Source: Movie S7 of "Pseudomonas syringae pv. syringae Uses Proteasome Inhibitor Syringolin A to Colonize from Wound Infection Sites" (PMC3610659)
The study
The authors work with Pseudomonas syringae pv. syringae B728a, a bacterial leaf pathogen that produces the small-molecule proteasome inhibitor syringolin A (SylA). They infect leaves of Nicotiana benthamiana and compare wild-type bacteria with a SylA-deficient mutant (ΔsylC), asking what SylA does during infection from wound sites.

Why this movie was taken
It is the wild-type recording of a wild-type/mutant pair. Leaves were infiltrated with 10^5 wild-type GFP-expressing bacteria/mL and, 24 h later, cut; the exudate leaking from the cut through infected tissue was filmed by confocal microscopy. Green is GFP in the bacteria (1–2 µm long). Red is not explained for this movie; in companion movies of infected leaves it marks chloroplasts. Single panel, 26 frames; stated length 100 s, so about 4 s per frame if that is real time. No clock or scale bar. The caption gives the frame as 512×512 µm, but the image is 512×512 pixels and the bacteria look too large for that, so the scale is uncertain.

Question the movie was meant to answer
How do the individual bacteria in the exudate behave over the recording, and is this the same across the field?

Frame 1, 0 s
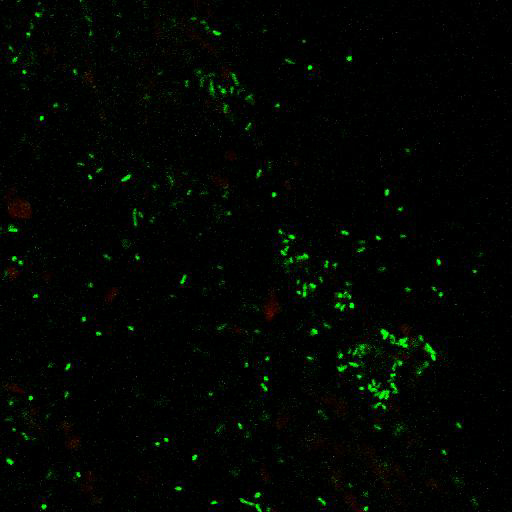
The exudate carries GFP-expressing *P. syringae* out of an infected *N. benthamiana* leaf 24 h after infiltration. In leaves, this pathogen lives mainly in the apoplast, the wall-lined space between mesophyll cells, where it multiplies into microcolonies. Its rods can swim with polar flagella, and cutting opens a route by which fluid and loosened bacteria can leave the tissue. Wild-type cells can make SylA, which irreversibly inhibits the plant's proteasome and, in other work, dampens salicylic-acid-dependent defence. SylA's known target is therefore in the host, so any effect on bacterial behaviour could be indirect. The recording asks whether the bacteria swim, drift or stay put, and whether they all do the same.

At the start the population is mixed: many bacteria lie singly or in pairs, while others gather in loose groups, the densest forming an incomplete ring around a space nearly empty of bacteria. These groups could be microcolony remnants, or cells held on debris or a plant surface that GFP does not show. Some paired rods may be dividing. Dimmer rods probably lie outside the focal plane, so the bacteria occupy some depth of fluid. The few larger, weakly fluorescent bodies are probably chloroplasts, perhaps released by the cut. One frame cannot show which bacteria are motile.

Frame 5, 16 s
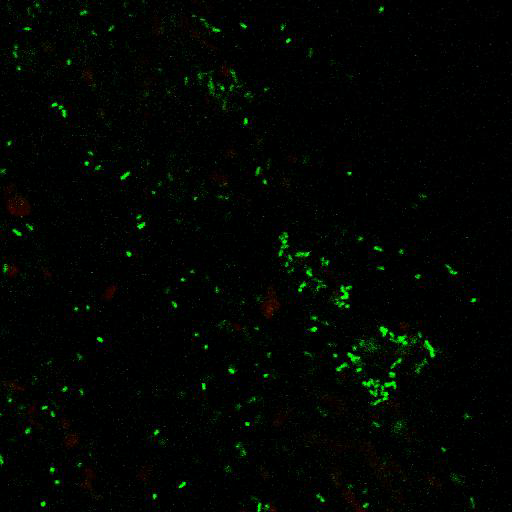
The bacteria now separate into held and mobile cells. The chloroplast-like bodies and the cells on the ring's upper and outer edges keep the same arrangement and share one small shift, under half a body length in 16 s. Most scattered bacteria move by about a body length every 4 s relative to them, so movement of the whole field is not the main cause.

The lower lobe of the ring and the small group above it behave in between: their rods change position and orientation every few seconds, yet the groups neither disperse nor visibly grow. These cells are probably confined or loosely tethered while Brownian motion or flagella jostle them. The immobile edge cells favour attachment to something unlabelled, though tight packing could also hold them.

Below the groups, roughly four in five bacteria reappear within about one and a half body lengths after 4 s, as diffusing cells would; fast swimmers would be replaced. Beyond the ring and in the open fluid farther up, bacteria more often shift outward, compatible with slow flow. Not every single cell is free, since isolated rods also hold position.

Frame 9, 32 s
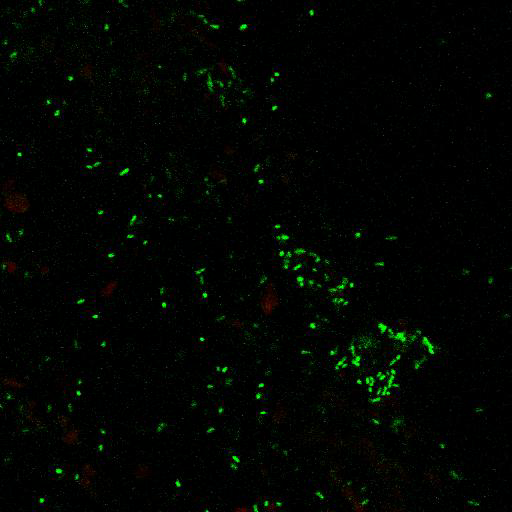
The free bacteria appear to be carried or jostled slowly rather than swimming fast. Below the groups, single cells typically move a body length or less in 4 s, far below the several body lengths per second typical of flagellated swimming, if the timing is real. Few of them lack a plausible partner in the next frame, so few could be fast swimmers.

Below and to one side of the groups, neighbouring cells creep in different directions, as Brownian motion or weak local currents would cause. On the ring's sparse side, several move steadily outward into emptier fluid, and a lone cell far out in the open fluid covers two to three body lengths in a 4 s step; this shared direction suggests gentle flow, though slow swimming is possible.

The ring's upper and outer cells and the faint group farthest from it hold their arrangement, so they remain anchored. Rods in the lower lobe and the group above it reorient. The part of that group nearest the ring, a tight packet until 28 s, has begun to lose packing, but no clear release is visible.

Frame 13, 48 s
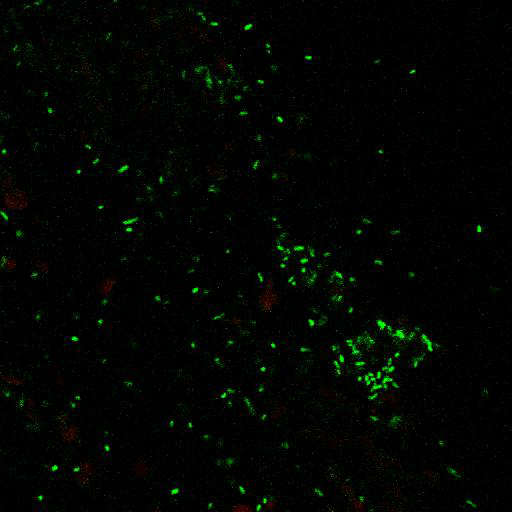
The small group above the ring has started to thin on the side facing the ring. That part, a tight packet of rods until 28 s, has lost nearly half its signal by 48 s, and several of its rods blur. A held rod elsewhere in the same group stays sharp, so a general loss of focus does not explain this; rods may have tilted or moved out of the plane, or left.

Held cells otherwise persist well beyond the clusters. Isolated rods far below the ring keep their places for 16 s, as do the ring's upper and outer cells, apart from a slight shift shared with the chloroplast-like bodies. One lone rod pivots while staying put, and the lower lobe's rods rearrange within its outline.

In the open fluid, trackable cells near the held material creep in different directions, which fits Brownian wandering. The one followed farther out moves about two and a half body lengths outward in the last 4 s, so flow probably matters more with distance. Three bacteria beyond the ring's sparse side linger. Other bacteria appear there within one 4 s interval; they could have swum in or crossed the focal plane.

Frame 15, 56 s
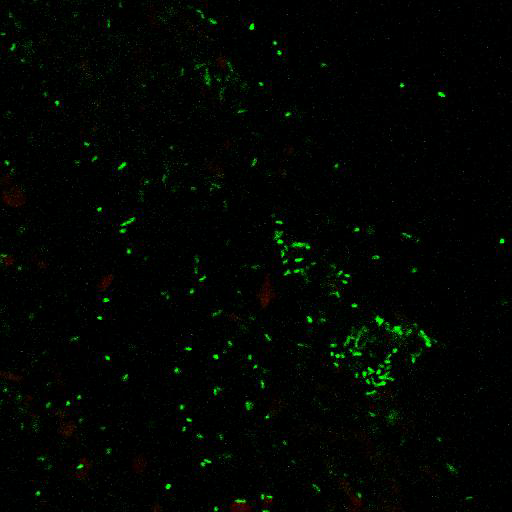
The free bacteria far out on the emptier side are carried by a weak common current. Four well-separated cells, from the upper open fluid to the far side of the ring, move in the same general direction over both 4 s steps, partly outward and partly along the margin of the tissue-like material. The three farthest cover about two to three body lengths per step. Independent swimmers would rarely agree like this. The anchored cells jump together by about half a body length just before 56 s, but in a different direction, so that jump does not produce the drift.

The current does not move every cell: two bacteria just beyond the ring's sparse side and one near the upper edge barely shift. They may be tethered or in slower fluid close to a surface. Isolated rods opposite the ring also hold, including an elongated rod and its short neighbour, which shift slightly against each other.

Rods in the group above the ring reorient, several now lying nearly parallel, while its ring-facing part stays thinned to about half its early signal. The lower lobe rearranges inside its outline. Among the scattered cells below, most can be matched from frame to frame with steps of about a body length, so they wander rather than swim fast.

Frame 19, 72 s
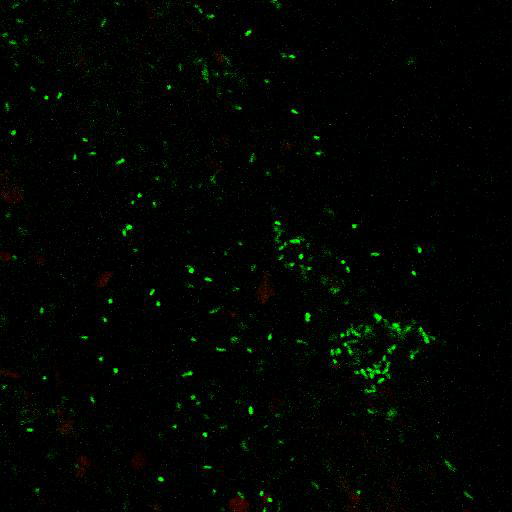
The current carries bacteria away mainly in the outermost fluid, while cells nearer the tissue-like material stay or wander, as expected if fluid moves more slowly close to a surface. Two bacteria in the open fluid keep moving outward, dim and are lost by 68 s, probably as they leave focus; another exits the field. A newcomer then appears and also moves outward. Nearer the groups, one bacterium creeps the opposite way by about three body lengths in 16 s.

The elongated rod and its short neighbour opposite the ring keep turning; by 72 s the long one looks short, as if tilted on end. This pair also shifts by about two body lengths against the anchored cells, so it is jostled or loosely caught rather than fixed. Rods that truly hold position mostly keep their angle, which suggests contact along the body; a bright cell or small cluster between the group and the ring is an exception and turns on the spot.

Rods in the lower lobe and on the ring's tissue-facing side rearrange within a stable outline. The group above keeps thinning where it faces the ring, to about a quarter of its early signal, while its held rod stays sharp. Its rods have left the plane or the group. Fast, directed swimming is still not demonstrated.

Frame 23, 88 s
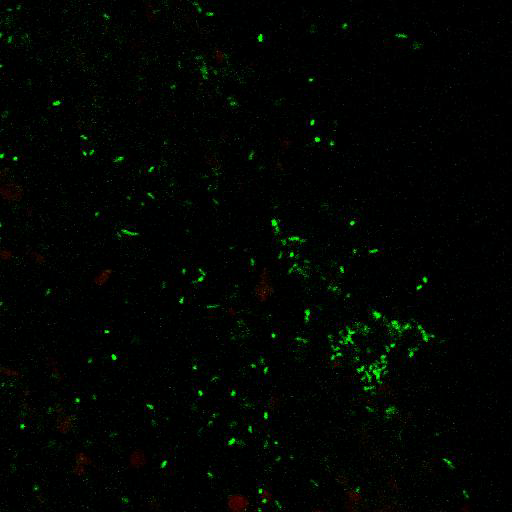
The current carrying bacteria through the outer fluid weakens toward the tissue-like material. Newcomers from the upper edge travel partly along it and outward, the clearest covering two to three body lengths per 4 s. By 88 s the outermost trackable cells are still advancing about two body lengths per step, while at least three cells closer to the held material move less than a body length. A shear of this kind, with slow fluid near a surface, explains both without any cell switching its swimming on or off. Nearer the ring, two neighbouring bacteria travel together along its sparse side instead of outward, so flow direction is local.

Attachment still decides which bacteria hold their places. Isolated held rods mostly keep the same angle as well as the same place, so they are probably fixed at more than one point. Freely turning rods below the groups usually shift as they turn, as jostled free cells do; the bright cell or small cluster between the group and the ring still turns on the spot.

The lower lobe's rods keep rearranging within its outline, and the ring's outer edge stays fixed. The ring-facing part of the group above does not refill. Most scattered cells below can again be matched at 4 s, though less completely around 84 s, so an occasional swimmer is not excluded.

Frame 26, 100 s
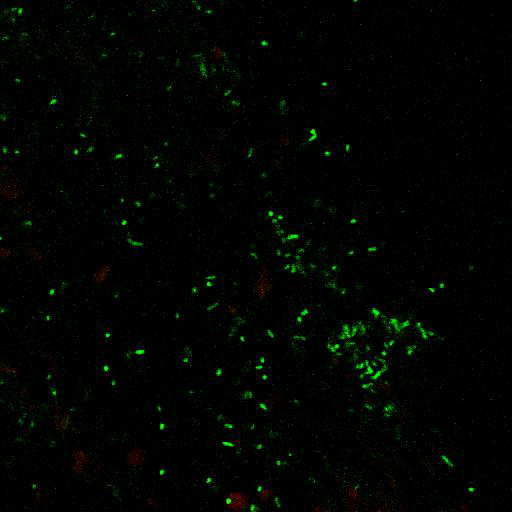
The population stays divided to the end: anchored cells persist while free bacteria drift or wander. The pair beyond the ring's sparse side moves outward by about two body lengths, turning as it goes. Another cell farther up advances, slips back and advances again, as a weak current plus jostling would produce. Two bacteria that were nearly three body lengths apart at 88 s have met and now lie as an angled pair, so at least this pair is an encounter rather than a division.

The ring's outer edge and chloroplast-like bodies stay in place, and the lower lobe's rods again rearrange within its outline. The group above does not recover: its ring-facing part remains at about a quarter of its early signal, although a held rod within the group is as bright as before, so its loose rods have left the plane or the group. The faint group farthest from the ring fades together with a chloroplast-like body on the same side of the field, while anchored rods on the opposite side sharpen; that fading is a change of focus.

Among the scattered cells below, nearly nine in ten can be matched within two body lengths after 4 s. They behave as slowly wandering cells, with no sign of fast swimming. This wild-type recording alone cannot show whether SylA affects movement; that needs the ΔsylC comparison.

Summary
Cutting the infected leaf released wild-type *P. syringae* into exudate, where cells that attach or become trapped stay put while free cells move. Held cells and the chloroplast-like bodies share a drift of about three body lengths over 100 s, with a jump near 56 s; this is movement of the sample. Once it is allowed for, the incomplete ring keeps its outer edge throughout, and rods in its lower lobe rearrange inside a stable outline. Scattered cells below the groups wander by about a body length per 4 s, and the area they explore grows in proportion to time, as diffusion predicts. In the open fluid, bacteria are carried outward and along the margin, faster with distance from the held material, as in fluid slowed near a surface. The ring-facing part of the group above the ring thins after 28 s to about a quarter of its signal by 76 s, while a held rod in the same group stays bright, so loose rods left the plane or the group. The faint, farthest group fades through a focus change. SylA's role is not visible here; its known target is the host proteasome.

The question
The bacteria do not all behave alike, and location matters. Some are fixed, some turn or rearrange within a cluster, scattered cells diffuse, and cells in the outer fluid are carried by a current. Only about 3% of scattered cells below the groups have no partner within two body lengths in either neighbouring frame. In the companion hanging-drop movie of the same strain, swimmers are replaced completely within one shorter interval, so fast swimming by many cells would have shown here. It is not seen; occasional or slow swimmers remain possible, and the uncertain scale prevents firm speeds.

In the companion ΔsylC exudate movie, nearly all bacteria form one dense, still mass with few free cells at its edge, whereas these wild-type cells are mostly dispersed. One field of each cannot tell whether this reflects SylA, density or the site of the cut. Other work reports that SylA production favours wound entry and lesion spreading in *N. benthamiana* (cited in PMC4262972).

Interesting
Bacteria outline a space nearly free of sharp cells, and the ring lasts 100 s. They may line an unlabelled plant cell or debris, or be held in a matrix. I am confident that the ring persists, but not of its cause. Transmitted light with cell-wall and polysaccharide stains would test this.

At least fourteen isolated held rods keep their angle as well as their place, and only a few turn on the spot. That favours contact along the body, or burial in a matrix, over attachment at one pole. My confidence is moderate, because 4 s sampling misses fast wobble. Imaging at 20–50 frames per second, with flagellar and pilus mutants and killed cells, would separate tethering, wobble and firm adhesion.

One group loses its loose rods within about 50 s while a rod inside it stays fixed. This could be dispersal into the exudate, the step that would let bacteria leave a colony, or rods sinking out of the plane. Confidence in the loss is high, in its cause low. Fast z-stacks would distinguish the two.

